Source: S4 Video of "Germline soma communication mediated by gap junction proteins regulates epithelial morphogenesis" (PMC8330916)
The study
The authors work on the Drosophila ovary. An egg chamber is a cyst of 16 germline cells, including the nurse cells, enveloped by a layer of somatic follicle cells. They study how anterior follicle cells change from cuboidal to squamous shape, and test what gap junction proteins and calcium do in this.

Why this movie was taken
It is a control for companion movies in which the calcium sensor is expressed in both nurse cells and anterior follicle cells. Here the genetically encoded sensor GCaMP6 (green, brighter when free calcium rises) is expressed only in the nurse cells (genotype UAS-GCaMP6; T331-Gal4). Grey is the transmitted-light (Nomarski) image, which also shows cells without sensor. Single panel, live confocal time lapse of an egg chamber. The printed clock (minutes:seconds) runs from 0 to about 14 min 45 s over 178 frames, about 5 s apart. Scale bar 50 µm.

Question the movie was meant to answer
When the sensor is made only in the nurse cells, where is green signal seen, does it change over time, and is any seen in the surrounding follicle cells?

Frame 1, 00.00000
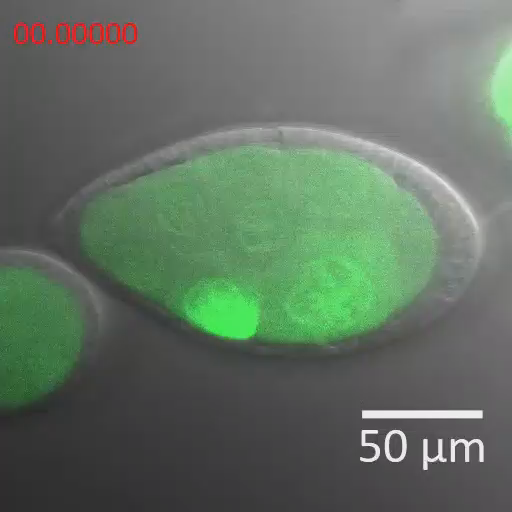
The egg chamber is a germline cyst of nurse cells and one oocyte, wrapped in a follicular epithelium. Nurse cells supply the oocyte through ring canals, cytoplasmic bridges left by incomplete divisions. From other work, gap junctions made of innexins also couple germline and follicle cells, offering a route for ions and small molecules such as calcium or IP3, but not for a protein as large as GCaMP6. Later, anterior follicle cells flatten over the nurse cells. In this control only nurse cells drive the sensor, so it tests whether germline signal can be mistaken for follicle-cell calcium.

The nurse cells already differ in calcium state. Most show a weak, even GCaMP6 signal, while one cell at the cyst's edge is intensely bright and a second, nearer the thicker, probably posterior epithelium, is moderately raised around and over its large nucleus. The bright cell's sharp border on one side suggests that calcium is not equalising freely between sister cells, although uneven sensor level could contribute; only change over time will separate these. The follicle layer, visible by Nomarski, has no evident signal. Lacking sensor, it could still have calcium activity that goes unreported. Its cells still form a fairly thick rim, suggesting a stage before marked flattening.

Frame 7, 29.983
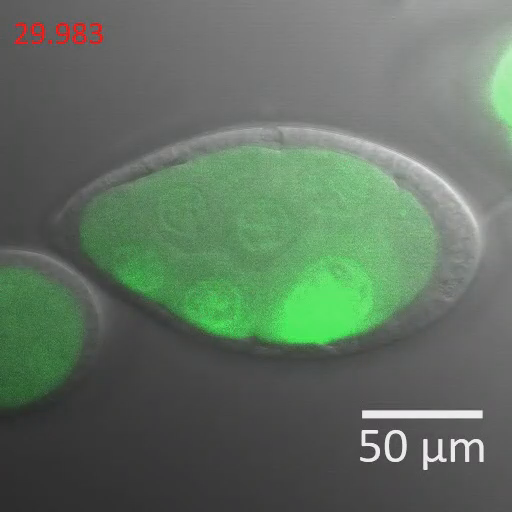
Individual nurse cells are firing separate calcium transients, fast to rise and slow to clear. The cell that was intensely bright at the start stays high for about 10 s, then dims gradually, with GCaMP6 signal lingering over its nucleus. Fading on this scale settles the earlier doubt: its brightness was mainly raised calcium, not extra sensor. A smaller, more anterior neighbour rises modestly from about 10–15 s, while the large posterior cell first dims slightly, perhaps finishing an earlier transient. At about 25 s that cell brightens at its outer edge, beside the follicle layer, and within 5 s most of it is intensely bright, with part of its nuclear region lagging.

This suggests a wave spreading inward from the cortex, probably store release reinforced by calcium-induced release, then slower pumping. Both responding cells flank the first, so a messenger could pass between them, but independent firing fits too. The follicle cells still show no evident signal.

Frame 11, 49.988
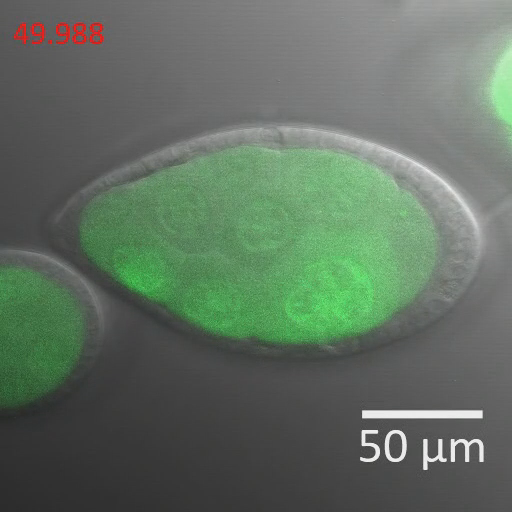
The large posterior nurse cell is now clearing its calcium. It stays near its peak until about 35 s, as the signal advances further across its nuclear region, then falls steeply by 45 s. The cytoplasm beside the follicle layer dims most, while a weak glow persists on the cell's inner side, so calcium probably spreads as pumps return it to the ER or expel it. GCaMP6 signal outlasts this over the nucleus, as in the first cell, probably because nuclear calcium must leave through nuclear pores; slow sensor unbinding would affect both compartments. Dark patches there persist, so they are probably chromatin or nucleolus excluding sensor, and the earlier "lag" was only partly a delay.

The first cell keeps clearing but still holds roughly a quarter of its rise, so full recovery takes the better part of a minute. The small anterior cell has climbed slowly to a plateau, without the posterior cell's abrupt onset. Sister cells thus remain out of step despite their shared cytoplasm. The follicle layer shows no evident signal, even beside the posterior cell at its peak.

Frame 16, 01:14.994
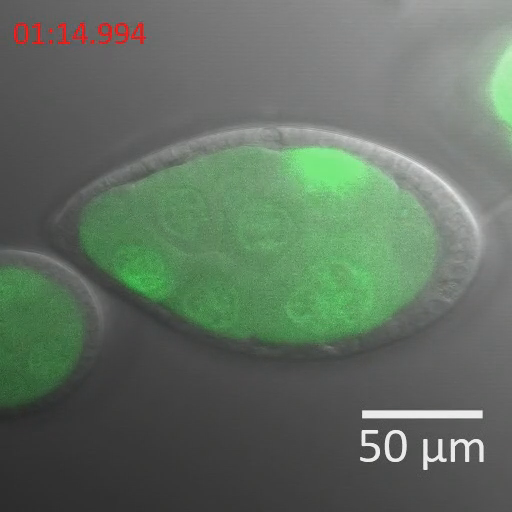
A further nurse cell now fires, on the opposite side of the cyst from the earlier active cells. It shows no evident rise at 1:09.994, yet within 5 s GCaMP6 is intensely bright where the cell abuts the follicle layer. The signal fades gradually toward the cyst interior, so this is probably a second calcium wave caught moving inward from the cortex. A trigger at that surface is plausible, whether influx, cortical ER release or a messenger from follicle cells, but the frames cannot choose. In fixed ovaries, germline innexin 4 sits in plaques beneath each follicle cell, facing follicle-cell innexin 2 (PMC2631599), so a route exists there. No rise crosses the quiet cells in between, which weakens simple neighbour-to-neighbour relay, although ring canals outside this plane could link them.

The large posterior cell keeps clearing, its nuclear signal fading last and slowly. The small anterior cell has stopped rising and may be starting to decline. Beside the new peak, a narrow blur of germline light crosses the border, but it falls below a tenth of the cell's level within about 3 µm and forms no cell-shaped patch, so the follicle cells themselves show no evident signal.

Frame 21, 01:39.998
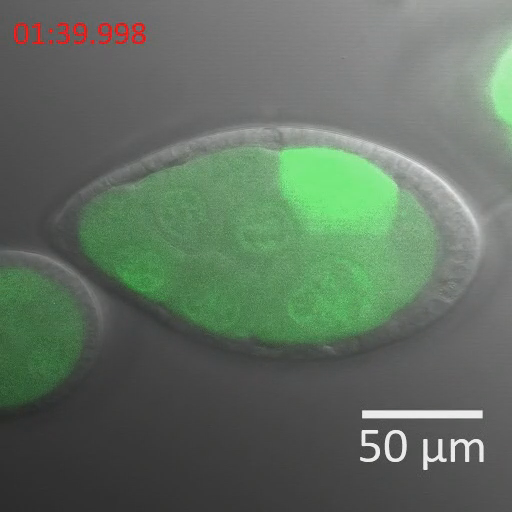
The calcium wave caught starting at the cortex now fills its nurse cell, confirming inward spread. GCaMP6 signal first extends along the follicle-facing side, reaching the sharp anterior border by 1:20 and the posterior border by 1:25. The inward front covers roughly 8 µm in the first 5 s and 5 µm in the next, then nears a straight edge about 35 µm deep, probably the cell's membrane, so only the early steps show true slowing. By 1:40 a zone beside that edge is still dimmer than the cortex. This lasting inward gradient suggests spread from a cortical source against pumps and buffers more than a fully regenerative wave, weakening my emphasis on calcium-induced release, at least here. The outer cytoplasm remains near sensor saturation, so any early clearing could be hidden.

No adjoining nurse cell rises, so any open ring canals are not visibly passing enough calcium to trigger them. The small anterior cell is now clearly declining, and the large posterior cell's nuclear signal is fading further. The follicle layer remains without evident signal.

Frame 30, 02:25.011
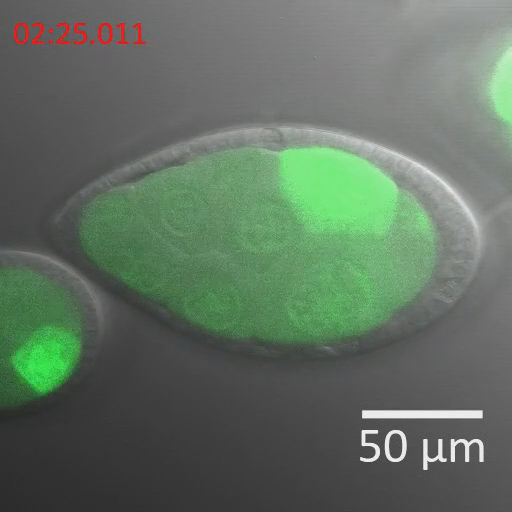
Calcium activity also arises in a separate cyst. In the neighbouring egg chamber one nurse cell, quiet at 2:10, is raised across most of its area by 2:20 and brighter still at 2:25, stopping sharply at its sister cells. Ring canals do not link different chambers, so this firing probably arises within that germline or its own follicle layer. Its rise looks nearly cell-wide, so a cortical start is not resolved here.

In the main chamber, the wave cell does not hold a simple plateau. Its anterior flank dims from about 1:50 to 2:15 while the rest stays near saturation, then refills by 2:25, so fresh release or entry, not just slow clearance, keeps its calcium high. The germline compartment behind it, capped by the thick posterior epithelium and probably the oocyte, shows its own local rise. A GCaMP6 patch appears within 5 s at 1:50 where it meets the wave cell, shifts a few micrometres posteriorly along the cortex and then persists. Passage from the wave cell through a ring canal or innexin channels is possible, as is local cortical release. The small anterior cell is back to baseline. Both follicle layers show no evident signal.

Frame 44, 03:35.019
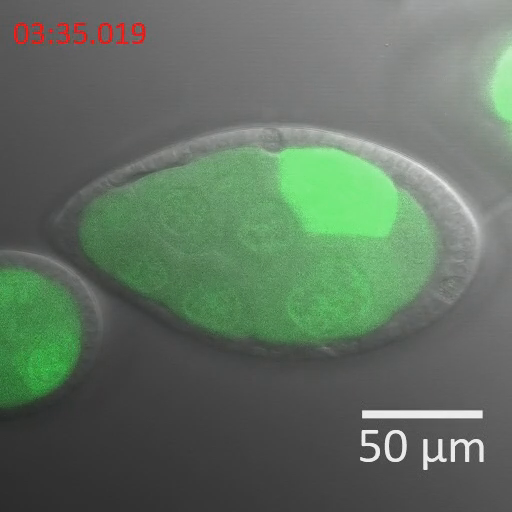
The neighbouring chamber's nurse cell is ending its transient while the germline around it slowly gains calcium. GCaMP6 stays high in the firing cell until about 2:35, falls markedly by 2:50, then fades more slowly, with signal lingering mainly over its nucleus, as in the main chamber. From about 2:40 to 3:35 its sister germline brightens modestly and diffusely. Calcium or a messenger such as IP3 may be leaking through ring canals, but the faint, broad rise, with no front leaving the firing cell, fits a separate slow response equally well.

In the main chamber, the wave cell is now near saturation right up to its inner border, more than two minutes after onset, after another slight dimming and refilling of its anterior flank. Renewed release or influx therefore still fits better than impaired clearance alone. Its sister nurse cells stay low. The rise in the probable oocyte holds at the cortex until about 3:00, then fades to a weak residue by 3:35. It never crosses the compartment, so pumps and buffers confine it for well over a minute. Neither follicle layer shows evident signal.

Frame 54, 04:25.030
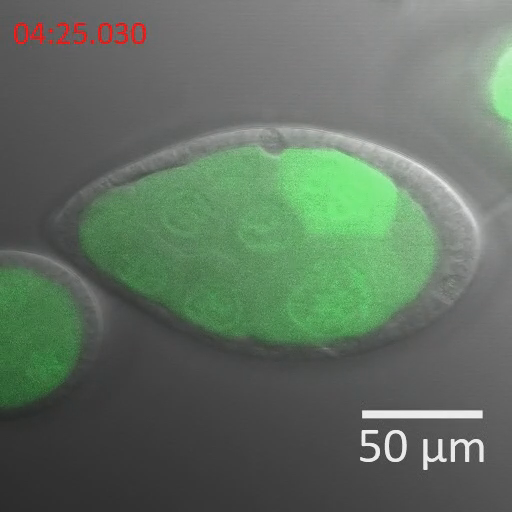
The long-lasting wave cell is finally clearing its calcium, nearly three minutes after it fired. GCaMP6 stays near saturation until about 4:00, dims slightly by 4:10, then falls clearly by 4:25. The cytoplasm on the anterior and inner sides dims most, while signal remains stronger over the nucleus and toward the follicle layer. This repeats the slow nuclear clearing of earlier cells. Pumping has probably overtaken influx or store release, so a lasting failure of clearance now looks less likely. No neighbour rises as the cell falls, suggesting that calcium is mostly pumped away rather than shared.

The probable oocyte produces a second local rise. At 3:45 a patch brightens at another point of its cortex, beside the posterior follicle cells and nearly 30 µm from the first. By 3:50 its peak has moved about 8 µm along the cortex and spread, and it fades to a weak residue by about 4:10. This is probably cortical release or influx that failed to become a wave, and its distance from the wave cell makes direct leakage from there less likely. In the neighbouring chamber, the broad germline rise reverses and the nuclear signal nearly disappears. Neither follicle layer shows evident signal.

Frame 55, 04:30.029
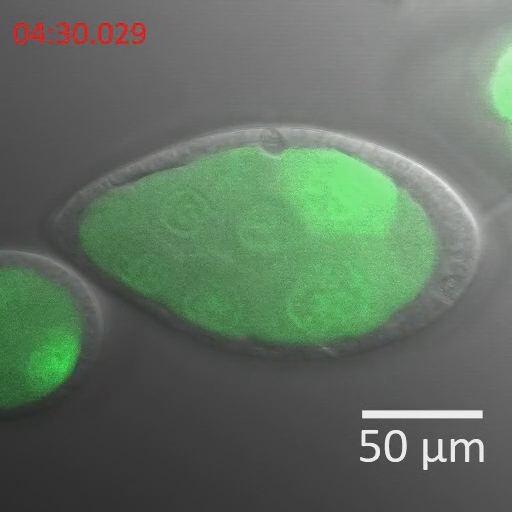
A nurse cell in the neighbouring chamber has fired a new calcium transient, starting within a single 5 s interval. GCaMP6 signal is strongest in the cytoplasm beside the follicle layer and over the adjoining nucleus, and it fades gradually into the germline, so this is probably another rise that began at the cortex and is still spreading. The signal appears where a faint nuclear glow remained at 4:25. This is therefore probably the cell that fired about two minutes earlier, firing again once pumps had largely restored its resting level and refilled its stores. A repeat would fit intrinsic, cell-specific excitability, although a recurring messenger from outside could do the same.

In the main chamber, the wave cell keeps clearing, with its anterior and inner cytoplasm now approaching its sisters' level while the posterior, follicle-facing side stays high. Calcium removal is thus uneven within one cell, or entry persists at that side. Neither follicle layer shows evident signal.

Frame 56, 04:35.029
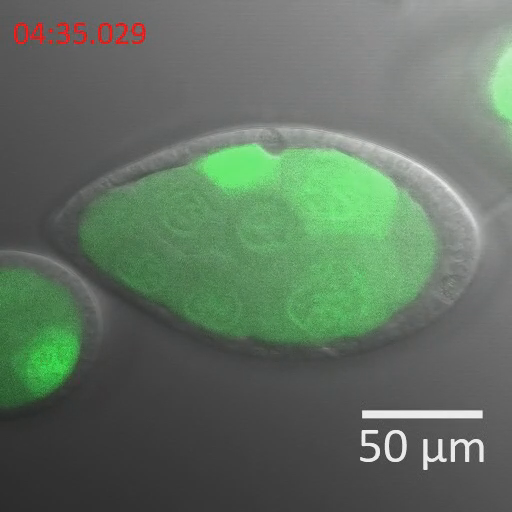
Another nurse cell in the main chamber has fired, just anterior to the long-lasting wave cell. GCaMP6 shows no evident rise there at 4:30, yet 5 s later a patch roughly 30 µm long beside the follicle layer is near saturation. Its inner edge is soft, so this is either another cortical wave caught moving inward or a small, already filled slice of a cell with a slanting membrane. The patch abuts a follicle cell that has rounded up since the movie began and now bulges into the germline between this cell and the wave cell; a signal from it is possible but unproven. The new transient starts beside the wave cell, but 3 min 20 s after that cell fired and while its calcium is falling. Direct spill from it is therefore unlikely; a delayed messenger or independent firing remains possible.

The wave cell's posterior, follicle-facing cytoplasm is now clearing too, weakening the idea of persistent entry there. In the neighbouring chamber, the repeat rise has spread inward around the nucleus, as expected for a cortical start. The follicle cells bordering the new peak still show no evident signal.

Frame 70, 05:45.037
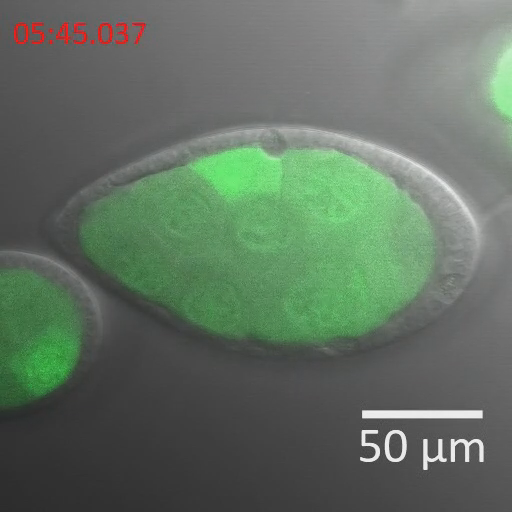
The newly firing nurse cell has completed its calcium wave and is starting to clear it. GCaMP6 fills the cell's small profile by 4:45, and the soft inner edge has become straight and sharp. This favours a wave caught moving inward over an already filled cell with a slanting membrane. Signal stays near saturation until about 5:35, then drops at the anterior and posterior flanks by 5:45 while the middle stays bright, perhaps over a nucleus. The plateau of about a minute falls between the 10 s and nearly three minutes of the earlier cells, so the balance of release, entry and pumping probably differs from cell to cell. No sister fires with it. A faint glow, fading over about 15 µm, appears in the cells just inside its border; this could be small leakage or light from cytoplasm slanting out of the plane.

In the neighbouring chamber, the repeat wave fills its cell by 4:45, peaks until about 5:00, then fades slowly, much as before. The long-lasting wave cell keeps clearing but remains brighter than its sisters, mostly over its nucleus, while the large posterior cell's nuclear glow is almost gone. The follicle layers still show no evident signal.

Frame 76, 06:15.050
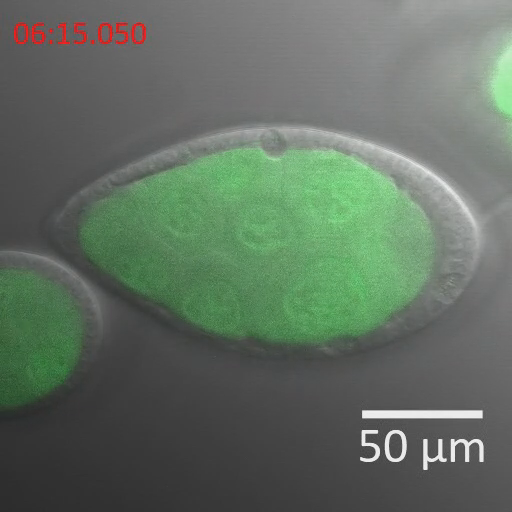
A nurse cell just anterior to the clearing one produces a local calcium rise that spreads but never becomes a full wave. At 5:55 a small GCaMP6 patch appears close to the follicle-facing side, right beside the clearing cell. By 6:00 it has spread into a weak glow reaching the nucleus, and by 6:15 only a slight rise remains. This looks like a brief local release or influx diluted by diffusion, buffers and pumps before it could trigger more release. Its position, about 80 s after the neighbour fired, allows limited passage of calcium or a messenger between sisters, as with the earlier patch beside the long-lasting wave cell, but coincidence is possible.

The cell that fired at 4:35 clears most of its calcium by 6:05, its last glow probably nuclear. The rest of the cyst seems slightly brighter, too diffusely to assign a source. In the neighbouring chamber, the repeat transient has nearly gone. The follicle layers still show no evident signal.

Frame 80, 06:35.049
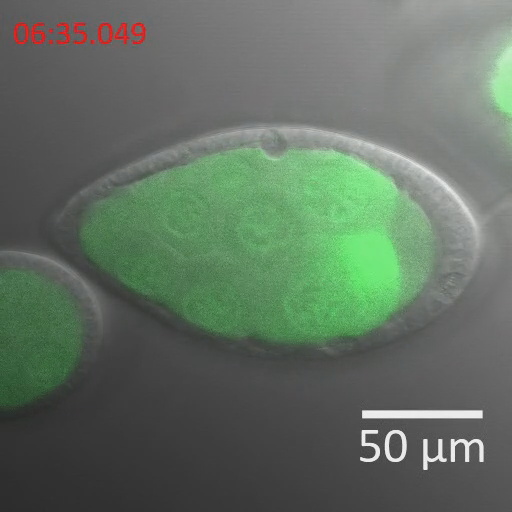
Two nurse cells bordering the dimmer posterior compartment, probably the oocyte, now raise calcium almost together, and both have fired before. At 6:20 one has a patch about 17 µm wide at its oocyte-facing side, away from the follicle layer in this plane. By 6:25 GCaMP6 is near saturation up to sharp borders with the oocyte and the other cell, but toward the large posterior nucleus the signal fades with no border. This is therefore probably the large posterior cell, firing again about 6 min after its first wave and from a different side. The signal advances little afterward, again like diffusion working against pumps and buffers.

The second is the long-lasting wave cell. It brightens weakly from 6:25 at its outer posterior corner, then more broadly by 6:35, about 5 min after its first onset, so recovery had left it excitable. This closely timed pair revives the possibility of a shared messenger, but the second rise does not start at their visible common border, so coincidence remains open. Follicle contact is not evidently needed to start a rise, although contact outside this plane is possible.

The oocyte does not rise with them. Its own earlier local rises show that it holds responsive sensor, so little calcium flows into it here. The follicle layer shows no evident signal, and the anterior local rise has faded.

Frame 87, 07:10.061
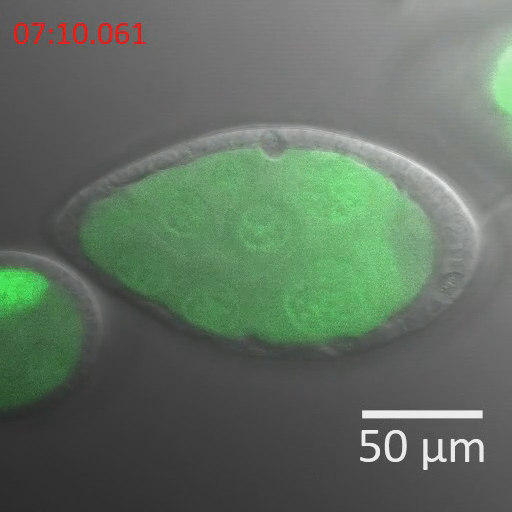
The pair of nurse cells beside the probable oocyte clears its calcium without either local rise becoming a full, intense wave. In the cell with the bright patch, GCaMP6 stays near saturation until about 6:40, fades steeply by 6:50, and by 7:00 leaves only a weak, broad glow that includes the large posterior nucleus, supporting its identity as that cell. This flattening gradient fits diffusion with pumping and buffering, with too little further release to carry the signal across the cell. Its partner, the former long-lasting wave cell, dims over the same period, its faint remaining signal mainly near the nucleus; its second response is thus far weaker than its first. The oocyte shows no matching rise.

In the neighbouring chamber, a nurse cell fires beside the follicle layer. It is quiet at 6:50, moderately raised with soft edges at 7:00, and intensely bright by 7:05. One flank then ends sharply, probably at a membrane, while the inner edge stays diffuse. It lies about 30 µm from the cell that fired twice before, across quiet cytoplasm, so a different sister is firing. Neither follicle layer shows evident signal, even beside this new peak.

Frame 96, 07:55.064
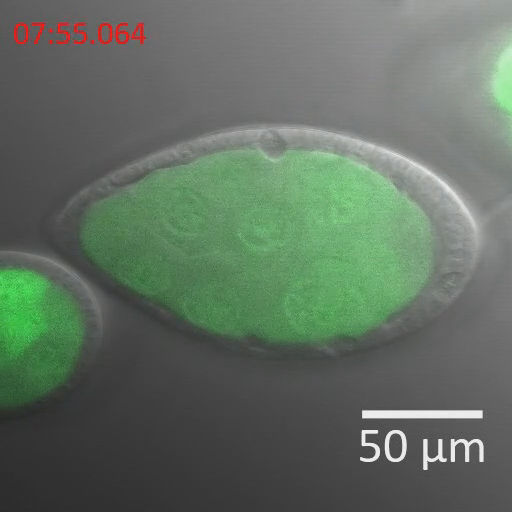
The neighbouring chamber's germline now raises calcium at three sites in turn. The nurse cell that fired there stays near GCaMP6 saturation until about 7:50. Its edge creeps inward only slightly, so release or entry is probably balancing pumps and buffers. At 7:40 a small patch brightens elsewhere in the cyst, beside the follicle layer, and by 7:50 has spread into a weak, broad glow, like the failed local rises in the main chamber.

Between 7:50 and 7:55, signal jumps about 15 µm deeper, filling an angular area that directly adjoins the firing cell, while that cell dims. An abrupt rise after a 45 s plateau suits a sister cell firing better than slow diffusion. A messenger crossing a ring canal is plausible, but so are coincidence or a late inward wave within one large cell.

The main chamber fires nothing new; its posterior nurse cells settle toward the oocyte's level, so part of their earlier contrast was probably residual calcium. Neither follicle layer shows evident signal.

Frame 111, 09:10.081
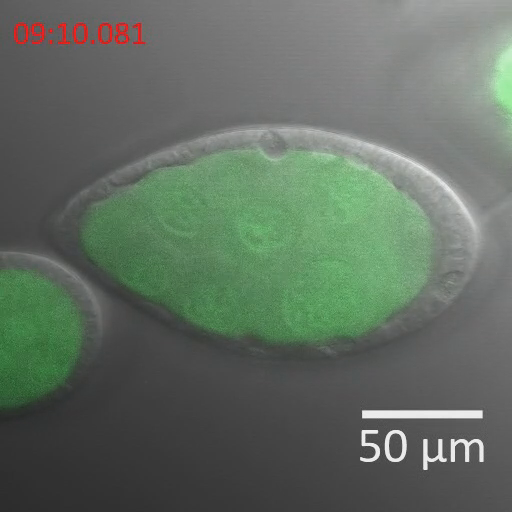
The deep area in the neighbouring chamber is a sister nurse cell firing in its own right. By 8:10 its GCaMP6 signal is near saturation up to straight, sharp borders, while the cell that fired first has already dimmed. A late inward wave within one large cell is therefore now unlikely. The order, one cell and then its direct neighbour as the first declines, fits a messenger crossing a ring canal or membrane contact, although a single sequence does not exclude coincidence. The second cell touches no follicle cell in this plane.

It holds its peak until about 8:30, falls by 8:45 and loses all but a trace by 9:10, so pumping overtakes release within about a minute. The surrounding germline, including the cell that had fired twice before, brightens modestly during the peak and fades with it. This second broad rise makes leakage between sisters more plausible, though out-of-focus light could add to it.

The main chamber fires nothing, so its activity comes in bouts. Both follicle layers show no evident signal.

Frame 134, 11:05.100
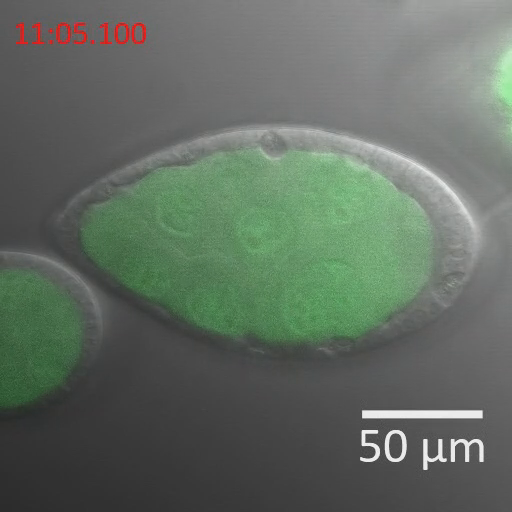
Neither chamber starts a clear calcium transient during these two minutes, so the germline is in a quiet interval, although a local rise lasting only a few seconds could have been missed. The neighbouring chamber is still recovering from its last bout: its GCaMP6 signal declines slowly and almost evenly until about 10:25, then levels off. Pumps and buffers are probably removing the modest calcium load left across that cyst. Bleaching alone is unlikely, because the main chamber does not dim in parallel, but a small focus shift could contribute.

In the main chamber, the nurse cells hold a low, nearly uniform level, so bouts are not followed by a lasting build-up of calcium. Faint signal persists over several nuclei, including the central one, whose cell has shown no clear transient. Part of the nuclear glow I attributed to slow clearance is therefore probably the sensor's resting distribution. Both follicle layers remain without evident signal, and with the germline quiet, there is no hidden background contribution there either.

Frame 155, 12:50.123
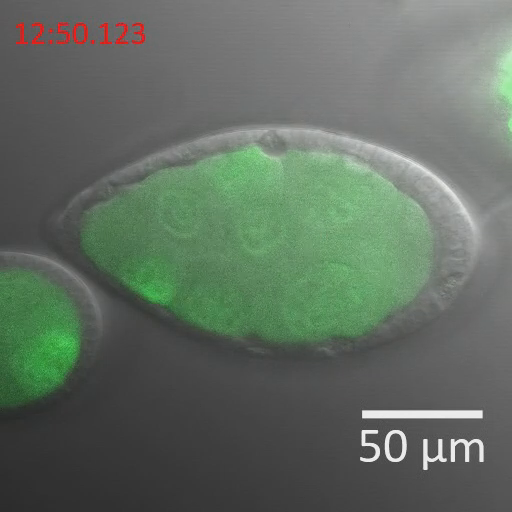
Both cysts end their quiet interval with new calcium rises that begin beside the follicle layer. In the neighbouring chamber, germline at one side brightens slightly and diffusely from about 11:10; then by 11:55 a cortical patch is bright at the same site as the failed local rise of 7:40. GCaMP6 signal extends along the follicle-facing side by 12:15, and its peak then shifts roughly 10–15 µm into the nurse cell that fired at 2:20 and 4:30, as the starting site dims. A second sister firing as the first recovers now fits better than one slow wave.

In the main chamber, the cell that fired at 4:35 rises again. It brightens first right beside the rounded follicle cell by 12:15 and moderately, over about 30 µm, by 12:50, ending sharply at its posterior border. Across the cyst, the small anterior cell, active in the first minute, brightens along its follicle-facing edge by 12:30 and more intensely by 12:50, fading inward. Its posterior neighbour, bright at the start, gains only about a tenth. Quiet cells separate the two active ones, so direct relay in this plane is unlikely. The near-simultaneous restart in both chambers raises a shared external cue, though coincidence remains possible. The follicle layers still show no evident signal.

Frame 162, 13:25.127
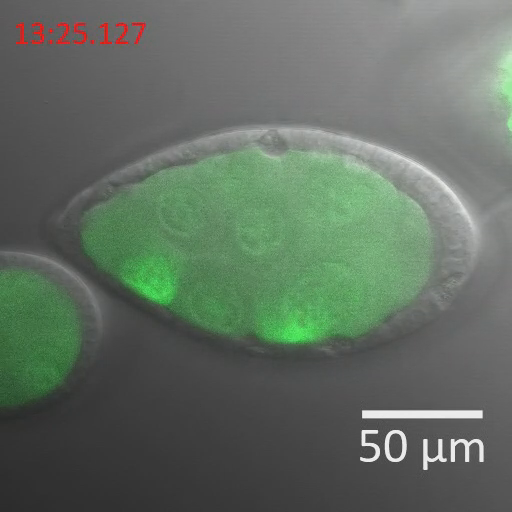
The large posterior nurse cell starts another calcium rise beside the follicle layer, at the same outer side as its first wave. It is quiet at 13:10, has a faint patch of GCaMP6 signal at its outer edge by 13:15, and by 13:25 is intensely bright over about 30 µm, the signal fading inward toward its large nucleus. This onset builds over roughly 10 s, more gradually than the earlier jumps, again suggesting a cortical source feeding an inward spread. Coming almost 13 min after that first wave, it shows that a cell can return to firing after long silence. A sister that has risen only slightly separates it from the active anterior cell, so direct relay is not evident in this plane.

That anterior cell fills slowly inward until about 13:15, with a sharp posterior border and a softer inner edge, then stays high; entry or release probably offsets pumping. The moderate rise across the cyst has mostly faded by about 13:10 without becoming a full wave. In the neighbouring chamber, the shifted peak clears by about 13:15, leaving faint signal probably over a nucleus. Neither follicle layer shows evident signal, even beside both bright cells.

